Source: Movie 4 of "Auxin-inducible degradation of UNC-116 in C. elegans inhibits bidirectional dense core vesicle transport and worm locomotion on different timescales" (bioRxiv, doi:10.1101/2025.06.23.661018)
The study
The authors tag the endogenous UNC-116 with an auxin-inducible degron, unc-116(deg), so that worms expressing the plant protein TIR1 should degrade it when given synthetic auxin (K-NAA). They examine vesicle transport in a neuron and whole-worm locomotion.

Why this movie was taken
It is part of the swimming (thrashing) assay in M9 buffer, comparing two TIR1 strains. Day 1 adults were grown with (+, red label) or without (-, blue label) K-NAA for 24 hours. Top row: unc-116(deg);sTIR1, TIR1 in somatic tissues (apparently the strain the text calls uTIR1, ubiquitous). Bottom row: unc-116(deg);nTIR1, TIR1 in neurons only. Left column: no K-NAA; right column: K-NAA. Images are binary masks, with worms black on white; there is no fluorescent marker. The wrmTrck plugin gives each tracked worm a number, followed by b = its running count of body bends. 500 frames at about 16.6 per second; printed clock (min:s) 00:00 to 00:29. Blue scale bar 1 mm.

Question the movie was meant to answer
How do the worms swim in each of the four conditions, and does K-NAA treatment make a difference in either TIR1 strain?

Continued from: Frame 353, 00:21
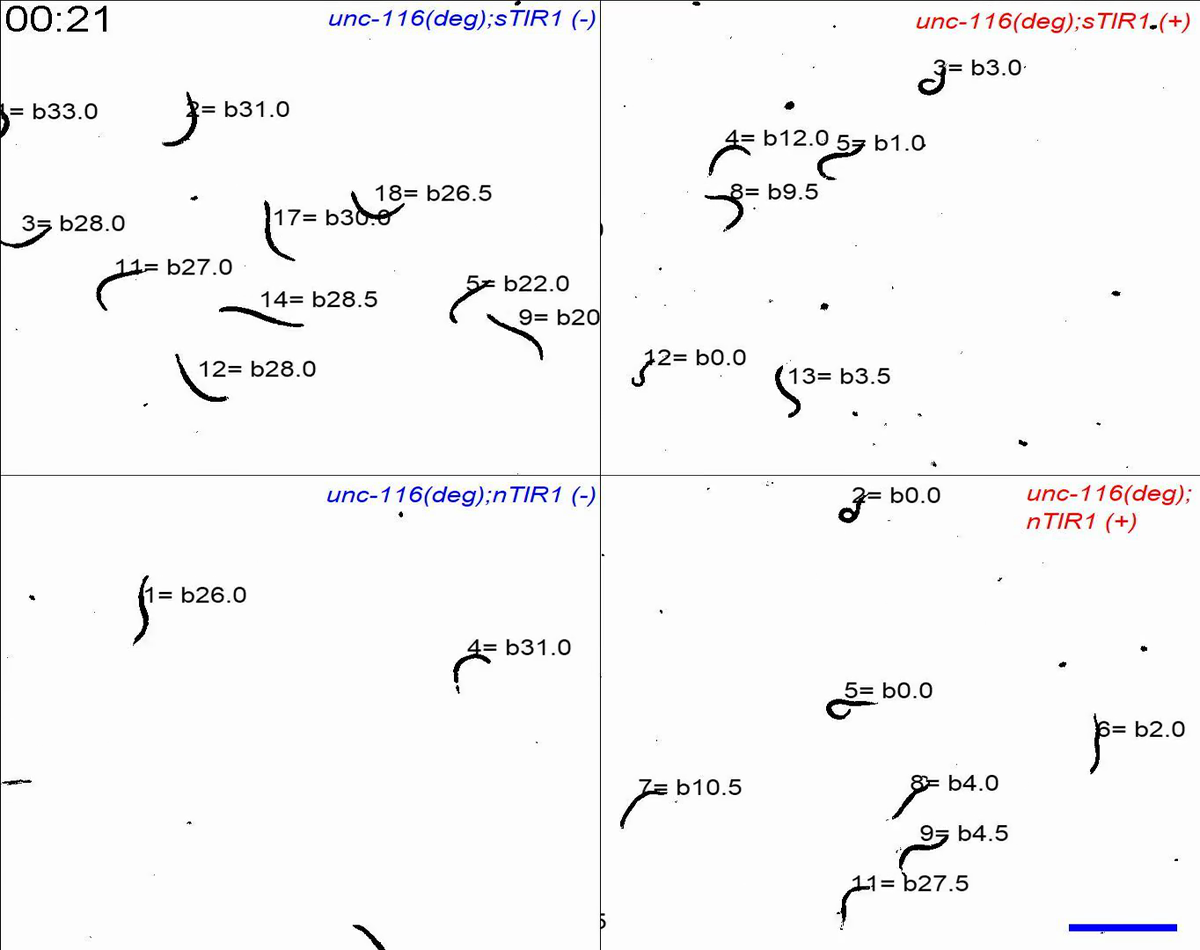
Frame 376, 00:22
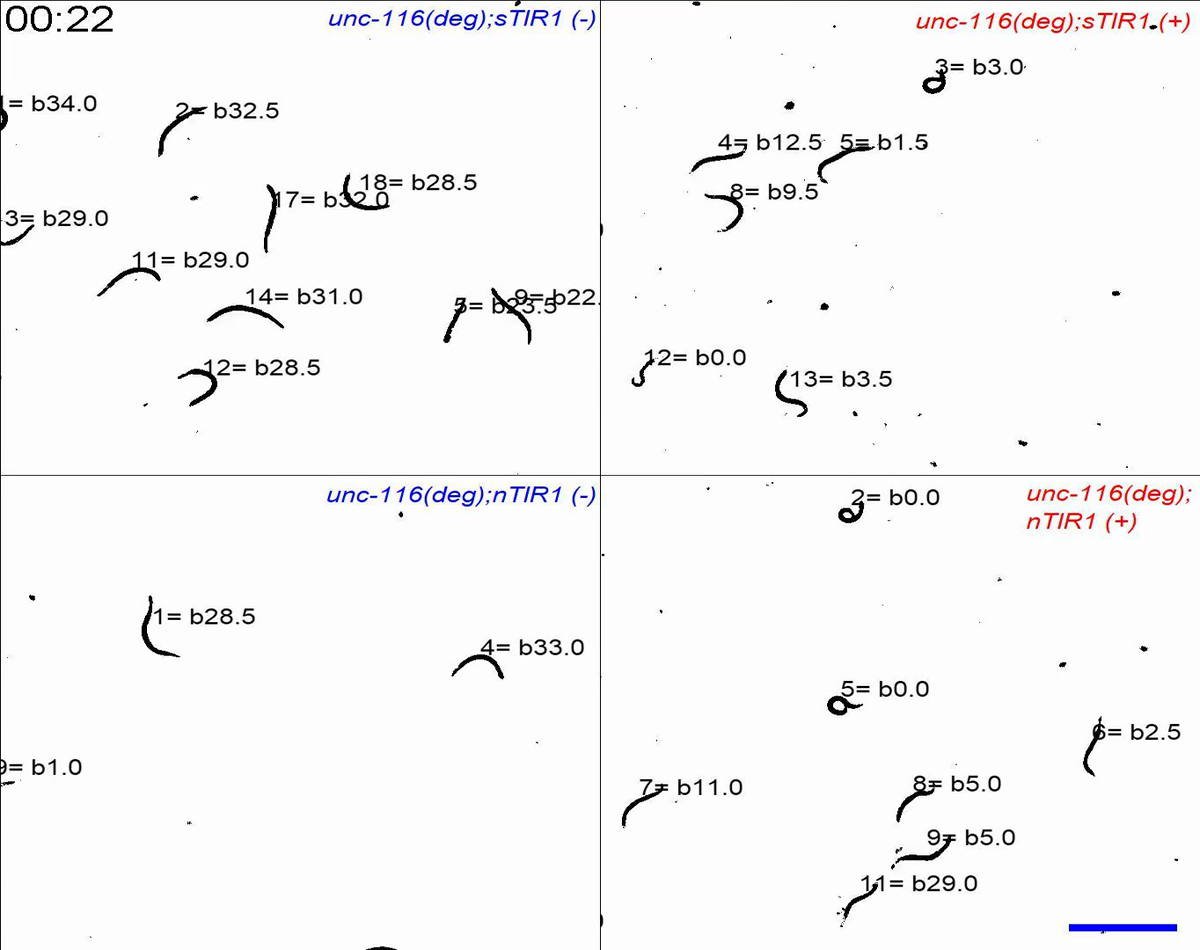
Treated motor circuits still cannot sustain a release from deep bends. nTIR1 worm 5 had just freed one end, but within about a third of a second the end that was still curled winds back into a closed loop; the freed end sticks out as a tail that is slowly drawn in, without a count. Treated sTIR1 worm 3 stays in its newly formed ring for the whole 1.4 s or so, far longer than the quarter-second in which untreated worm 18 reopened. This fits drive that relaxes the contracted side only briefly, probably from weak or unbalanced motor-neuron output.

Untreated sTIR1 worm 12 also lingers, curling into a near-ring and staying on one side for almost a second (gain 0.5), but it is already reopening. Other fully visible controls gain 1.5-2.5.

Treated sTIR1 worms gain 0-0.5: worm 4 passes from its arch to a shallow opposite bend, then flattens, and worm 8 remains almost still. Most treated nTIR1 worms also gain 0-0.5; worm 8 gains 1.0 again, mostly with modest bends, and worm 11 gains 1.5, suggesting residual alternation that varies between animals.

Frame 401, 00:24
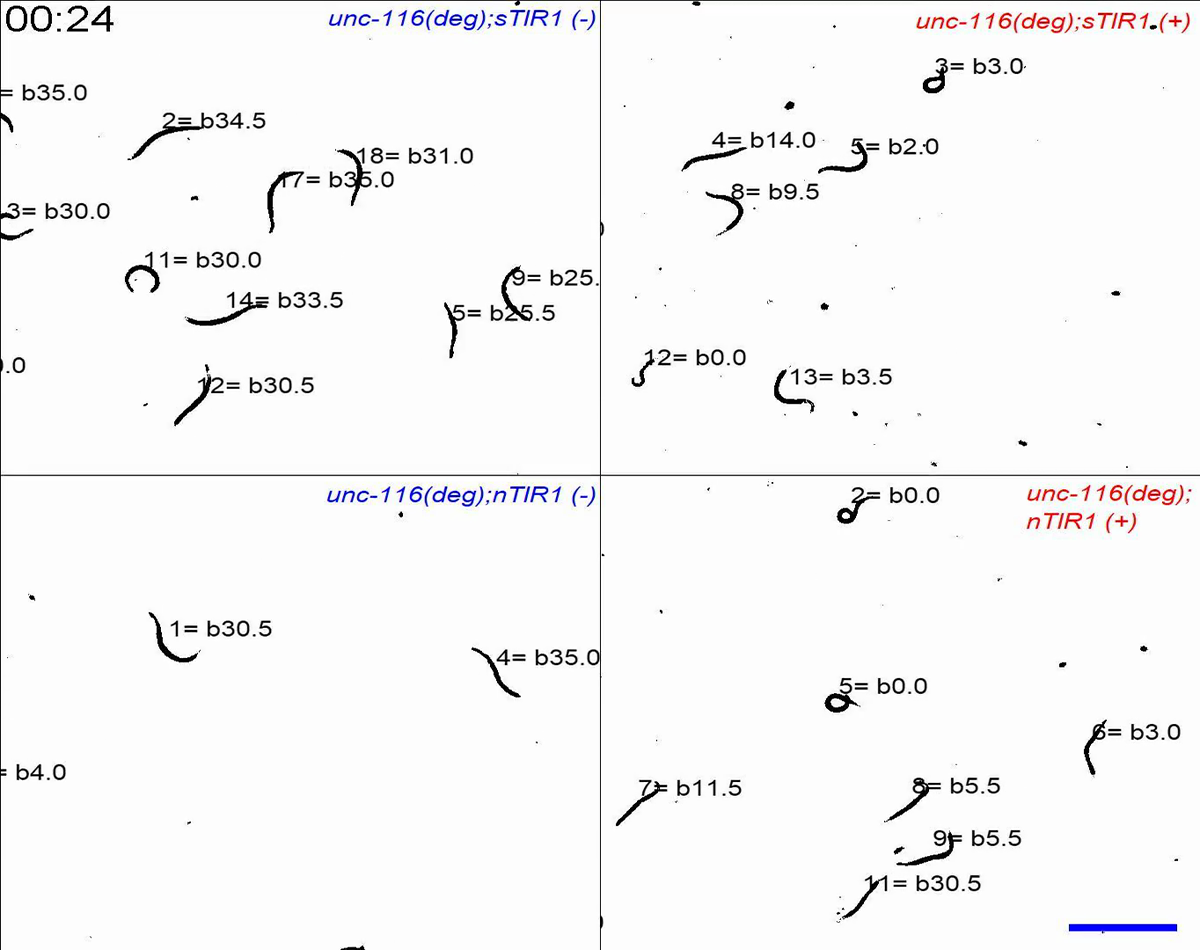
Untreated motor circuits clear a coil and resume alternation, whereas treated ones can remain on one side for seconds. Untreated sTIR1 worm 12, lingering in a near-ring last time, straightens within about a quarter-second, then reverses its bend and gains 2.0. Worm 11 now curls almost shut after about 0.7 s on one side (gain 1.0) and has not yet reopened. The other fully visible controls of both strains gain about 2.0-3.0 in roughly 1.5 s.

Treated sTIR1 worm 3 stays ringed for a second interval, and worm 8 has now held nearly the same hook for almost eight seconds, which makes a behavioural pause still less likely. Worm 4 gains 1.5, but from shallow flexing.

Treated nTIR1 worms 2 and 5 stay looped. Worm 8 keeps its arch for about 0.8 s, then passes through an S to a shallow opposite bend, gaining 0.5 like worms 6, 7 and 9. Worm 11 gains 1.5, although its bends have become shallower than most controls', so a normal count need not mean normal bending. Some alternation therefore survives, probably driven by weak or mistimed motor-neuron output.

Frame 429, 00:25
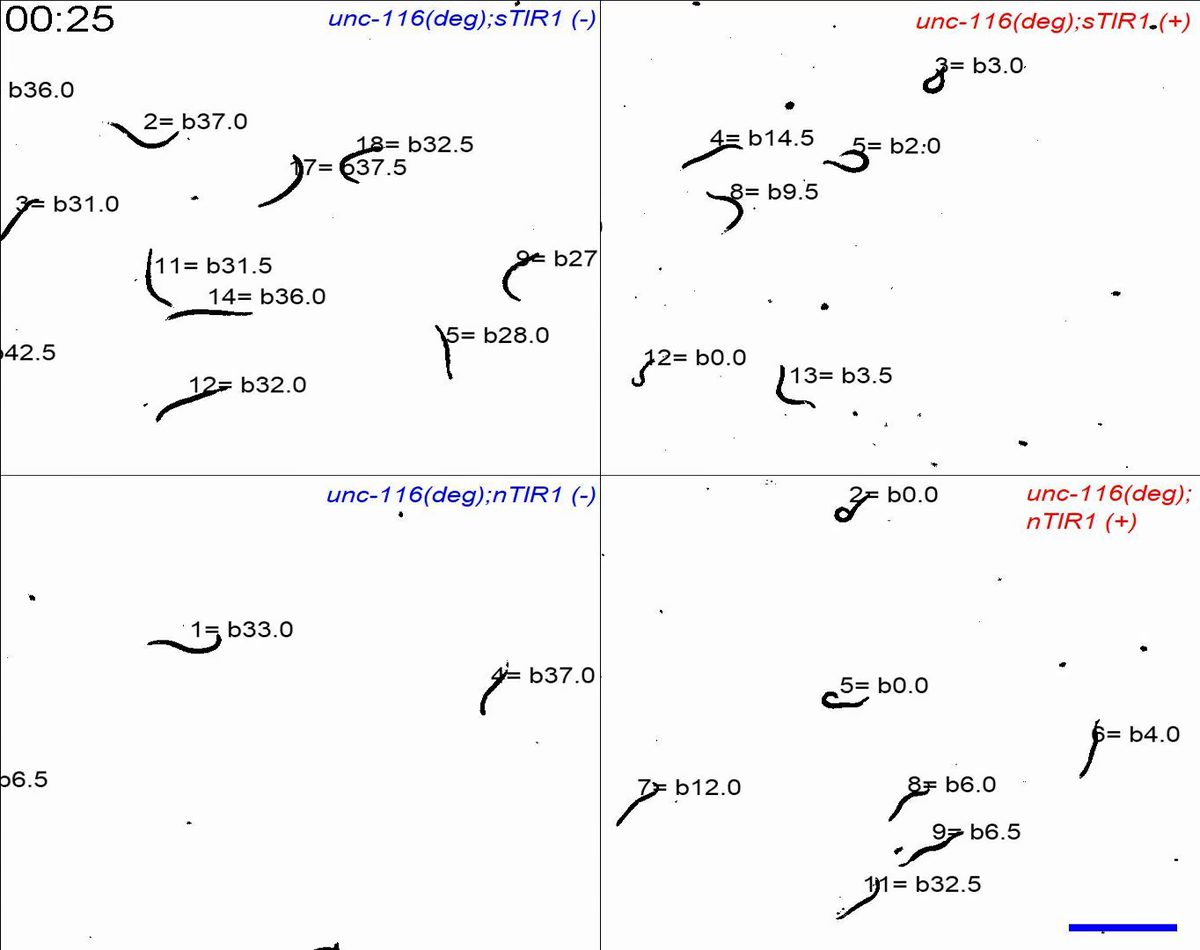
Treated neuromuscular systems can release part of the body while another part stays contracted. nTIR1 worm 5 opens its ring for the second time on film, straightening one end within about a second, but the other end remains tightly curled. The opening has so far lasted about as long as its first attempt and adds no count. Motor drive may therefore fail to spread along the body, perhaps because some motor neurons are more poorly supplied; the masks cannot distinguish head from tail.

Treated sTIR1 worm 3 stays looped for a third interval and worm 8 keeps its hook, while worm 5 slowly deepens its bend without scoring. Only worm 4 gains, by 0.5. Untreated sTIR1 worm 11 opens its near-ring within about 0.3 s, re-curls, then opens again. Worm 12 holds a C for about 0.8 s before straightening; each gains 1.5, against 2.0-2.5 in most controls.

Treated nTIR1 worm 11 gains 2.0 and worms 6 and 9 gain 1.0, so residual alternation still varies widely.

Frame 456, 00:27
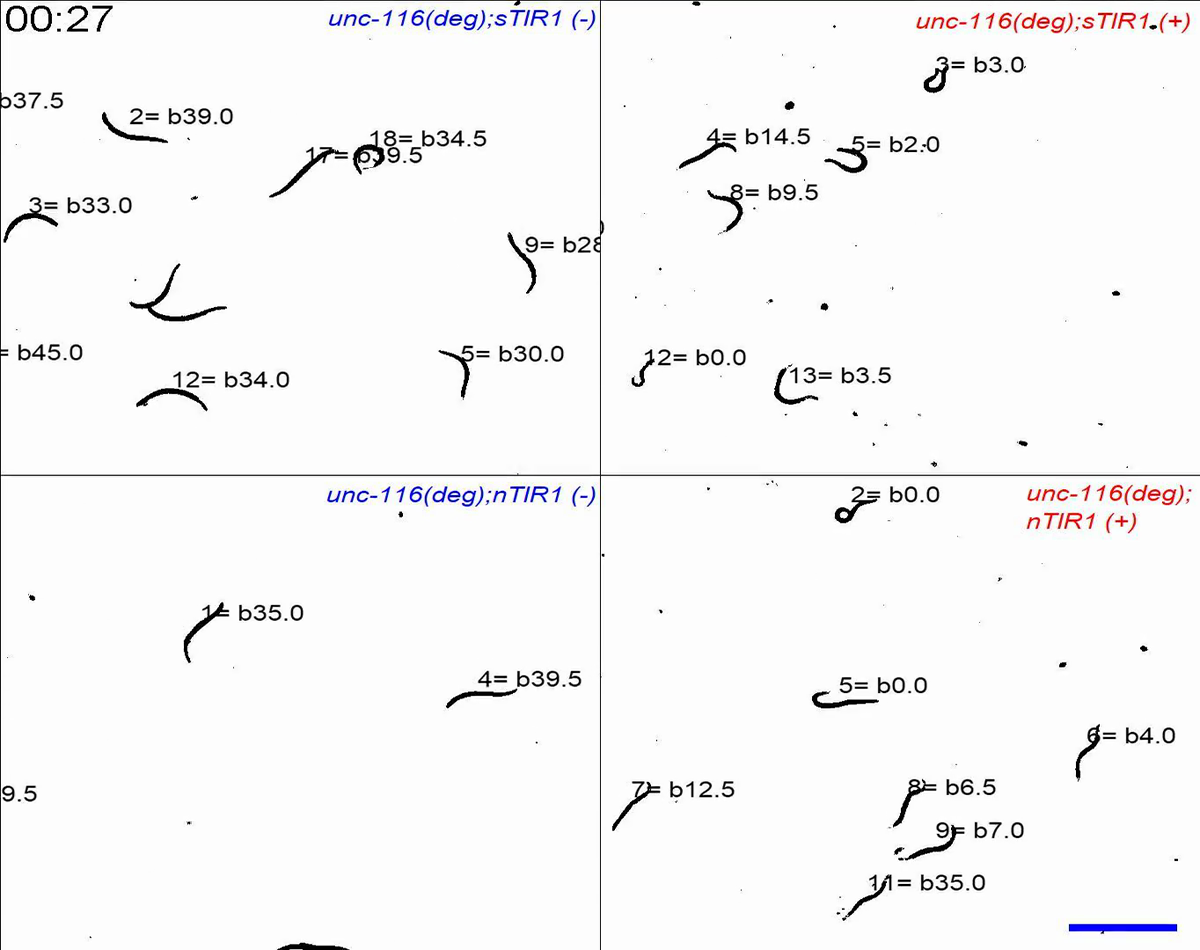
Treated motor circuits can relax a contracted region quickly yet still fail to turn that release into alternation. nTIR1 worm 5's freed end stays out, but its still-curled end tightens into a closed loop for under a second, then springs open within about 0.3 s to leave a long J, its widest opening so far. That last release is as fast as in controls, so slow relaxation is not the whole defect. The curled end stays hooked and no count follows; the opposite-side muscle may be recruited too weakly or too late.

None of the treated sTIR1 worms scores. Worm 4 deepens its arch and flattens again on the same side, worm 13 slowly bends into a C, and worms 3 and 8 hold their loop and hook.

Most fully visible controls of both strains gain 2.0-2.5 in about 1.7 s. Untreated sTIR1 worm 11 curls almost shut but reopens within about 0.3-0.5 s, before touching worm 14, which interrupts their counts. Treated nTIR1 worms gain 0-0.5, except worm 11, which gains 2.5 and may retain more motor.

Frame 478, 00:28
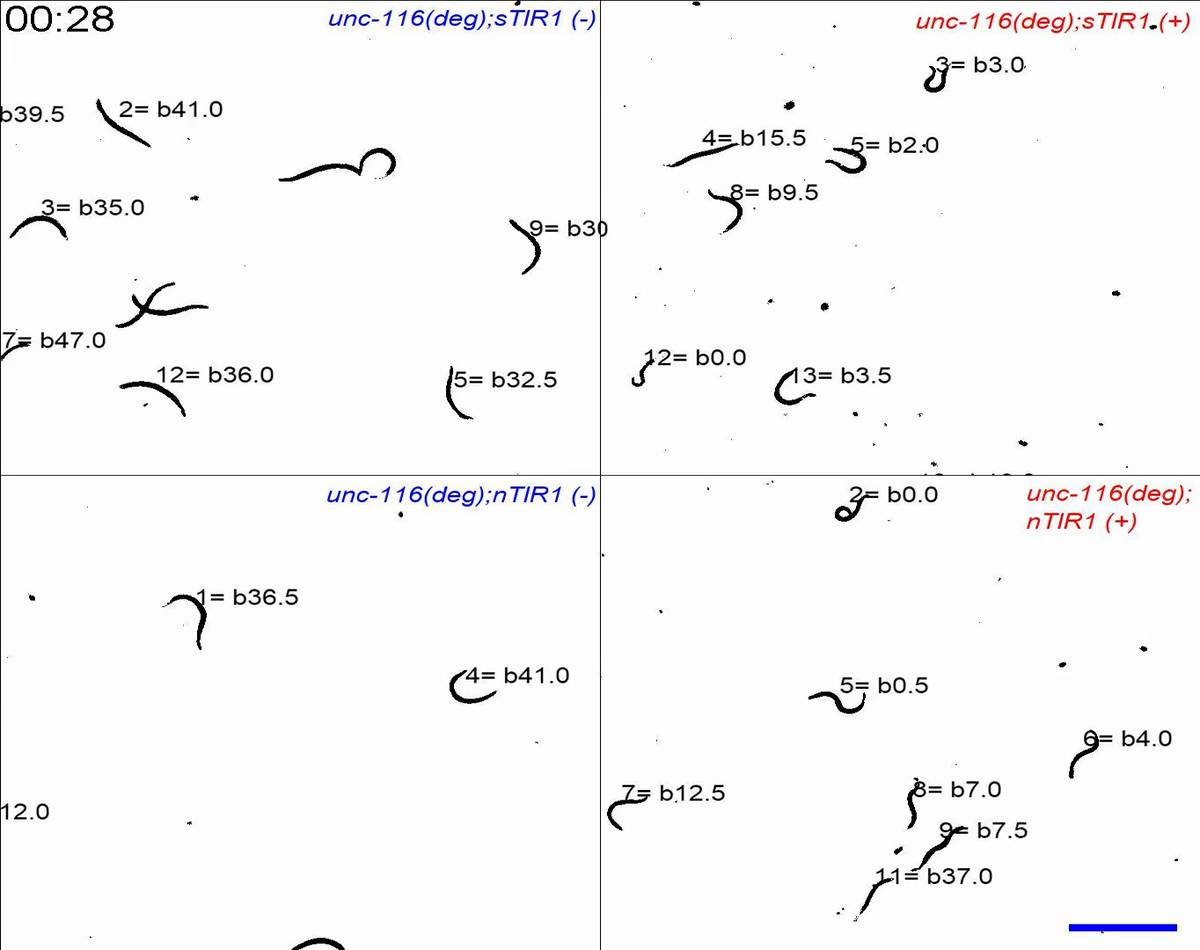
Even the most persistently coiled treated animal can complete a reversal, so its motor circuit is severely slowed rather than disconnected. nTIR1 worm 5 straightens its hooked end over about 0.6 s, then bends that end to the opposite side while the other end curves into a U, forming an S and scoring its first 0.5 in 28 s. Opposite-side muscle can therefore be recruited, so starting and repeating the switch is probably the larger difficulty. Treated sTIR1 worm 3 also loosens at last: its loop, closed for about six seconds, opens into a hook over roughly half a second, without a count.

nTIR1 worm 7 slowly curls from nearly straight into a hook without scoring, and worm 2 stays looped. Treated sTIR1 worms gain nothing except worm 4 (1.0), from shallow flexing. Fully visible controls gain 1.5-2.5 in about 1.3 s.

Readable totals are now about 30-41 in untreated worms of both strains, 2-15.5 in treated sTIR1 without the motionless worm 12, and 0-12.5 in treated nTIR1, except worm 11 at 37. Similar deficits still favour a mainly neuronal origin.

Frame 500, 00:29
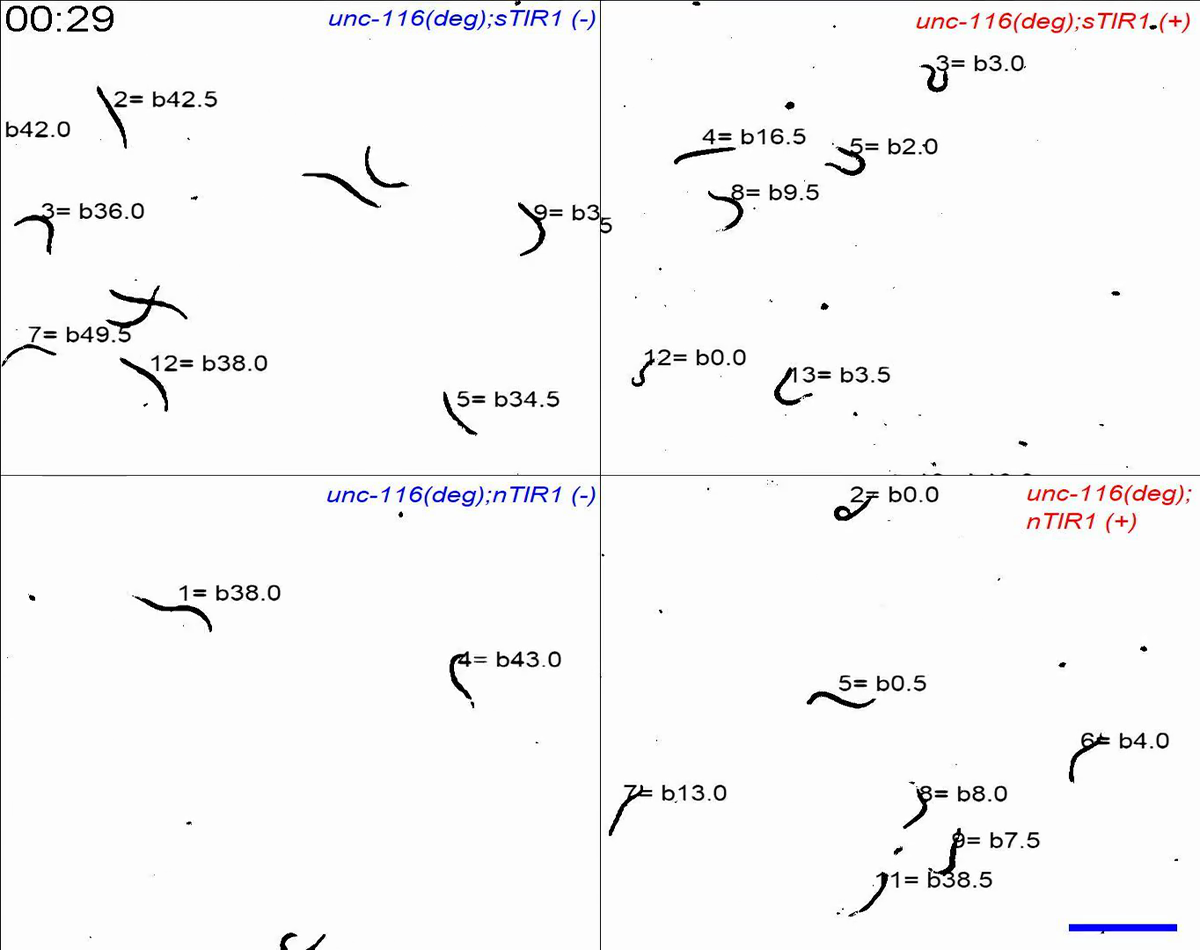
The film ends with the same division it opened with: untreated motor circuits alternate steadily, while treated ones bend but rarely repeat the switch. Untreated sTIR1 worm 9 flips its C-bend and returns in about 0.6-0.7 s, and most fully visible controls gain 1.5-2.0 in roughly 1.2 s.

Treated sTIR1 worms 5, 8 and 13 barely change shape, and worm 3 slowly bends its freed end outward; only worm 4 gains, by 1.0. Treated nTIR1 worm 5 relaxes its S into a shallow wave without re-coiling, its most sustained release so far. Worm 7 opens its hook over about 0.7 s (0.5), worm 8 alternates twice (1.0), whereas worm 9 folds into a U, then a J, without scoring. Worm 11 still matches controls at 1.5, with shallow bends.

Final totals are about 33-43 for fully visible controls, 2-16.5 for treated sTIR1 apart from the motionless worm 12, and 0-13 for treated nTIR1 apart from worm 11 at 38.5. K-NAA treatment therefore goes with slower swimming in both strains. Neuronal kinesin-1 loss probably suffices, by weakening or mistiming synaptic output, though the masks show neither motor loss nor synapses.

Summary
Swimming depends on cholinergic motor neurons contracting muscle on one side while GABA neurons relax the other, with the two sides alternating. UNC-116 is expected to supply those neurons' long axons. From the first seconds, untreated worms of both strains alternate, reversing about every 0.3 s at their fastest. They sometimes coil or pause, but usually reopen quickly; sTIR1 worm 18 opened from a ring around 00:21 within about a quarter-second. Most K-NAA-treated worms bend deeply but rarely repeat the switch. nTIR1 worm 5 stays ringed until about 00:20, re-coils, and scores its first reversal only around 00:28. Worm 2 never scores, yet for several seconds it loosens and tightens its loop about every 1.2 s, always on one side. Treated sTIR1 worm 3 coils around 00:21 and stays looped for about six seconds, and worm 8 holds one hook from about 00:16 to the end. Because muscle still contracts and some coils open fast, the main fault is probably starting and repeating alternation, through weak or unbalanced synaptic output. In other work, losing GABA transmission alone lowers swimming frequency (PMC7986531). The film shows an established state, with no steady trend across animals.

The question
Yes, K-NAA goes with much slower, coil-prone swimming in both strains. At 00:29, fully visible untreated worms reach about 33-43 bends (roughly 1.1-1.4 cycles per second), treated sTIR1 worms 2-16.5, and treated nTIR1 worms 0-13 apart from worm 11 (38.5); a small, motionless object tracked as treated sTIR1 worm 12 is left out. The frames at 00:09, 00:16 and 00:22 show the gap widening steadily. The auxin itself is an unlikely cause: in a companion movie, tagged worms without TIR1 make 51-53 bends in the same time with 72 hours of K-NAA and 53 without. That movie's reduced-function unc-116 mutants are often curled and make 0-1, and earlier work also found such mutants bending at very low frequency (PMC11423817), so slow, curled swimming is what kinesin-1 loss should give. Similar deficits suggest neuronal loss is enough, yet samples are small (two fully visible untreated nTIR1 worms), and motor loss is not shown. Which strain is worse cannot be judged.

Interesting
1. Treated nTIR1 worm 11 keeps a control-like bend rate (38.5), though in the last nine seconds its bends are shallower than most controls'. It may have kept UNC-116 through weak TIR1 expression or poor auxin uptake. The count is fairly secure, though its body was edge-cut early; the cause is a guess. Test: measure tagged UNC-116, bend rate and bend depth in the same individuals.

2. Some treated nTIR1 worms move without crossing sides. Worm 2 pulses its loop on one side, and worm 5 releases one end while the other stays curled or re-closes (00:20-00:27), with one release as fast as in controls. Rhythm, relaxation and opposite-side recruitment may fail separately. Confidence is moderate for the postures, low for the cause. Test: calcium imaging of dorsal and ventral muscle, and UNC-116 degradation in cholinergic or GABA neurons separately.

3. Treated worms of both strains have slightly shorter masks than controls, about 0.6 against 0.7 mm, which could mean reduced growth or contraction and might contribute to slow swimming. Confidence is low, since masks clip body ends. Test: measure straightened length and pharyngeal pumping, including TIR1-free worms on K-NAA.

4. Untreated worms here (33-43) make fewer bends than worms carrying the tag alone in the companion movie (53). Sessions may simply differ, but TIR1 can deplete some tagged proteins without auxin (PMC7252403). Test: film tagged worms with and without TIR1, all untreated, in one session and measure UNC-116.

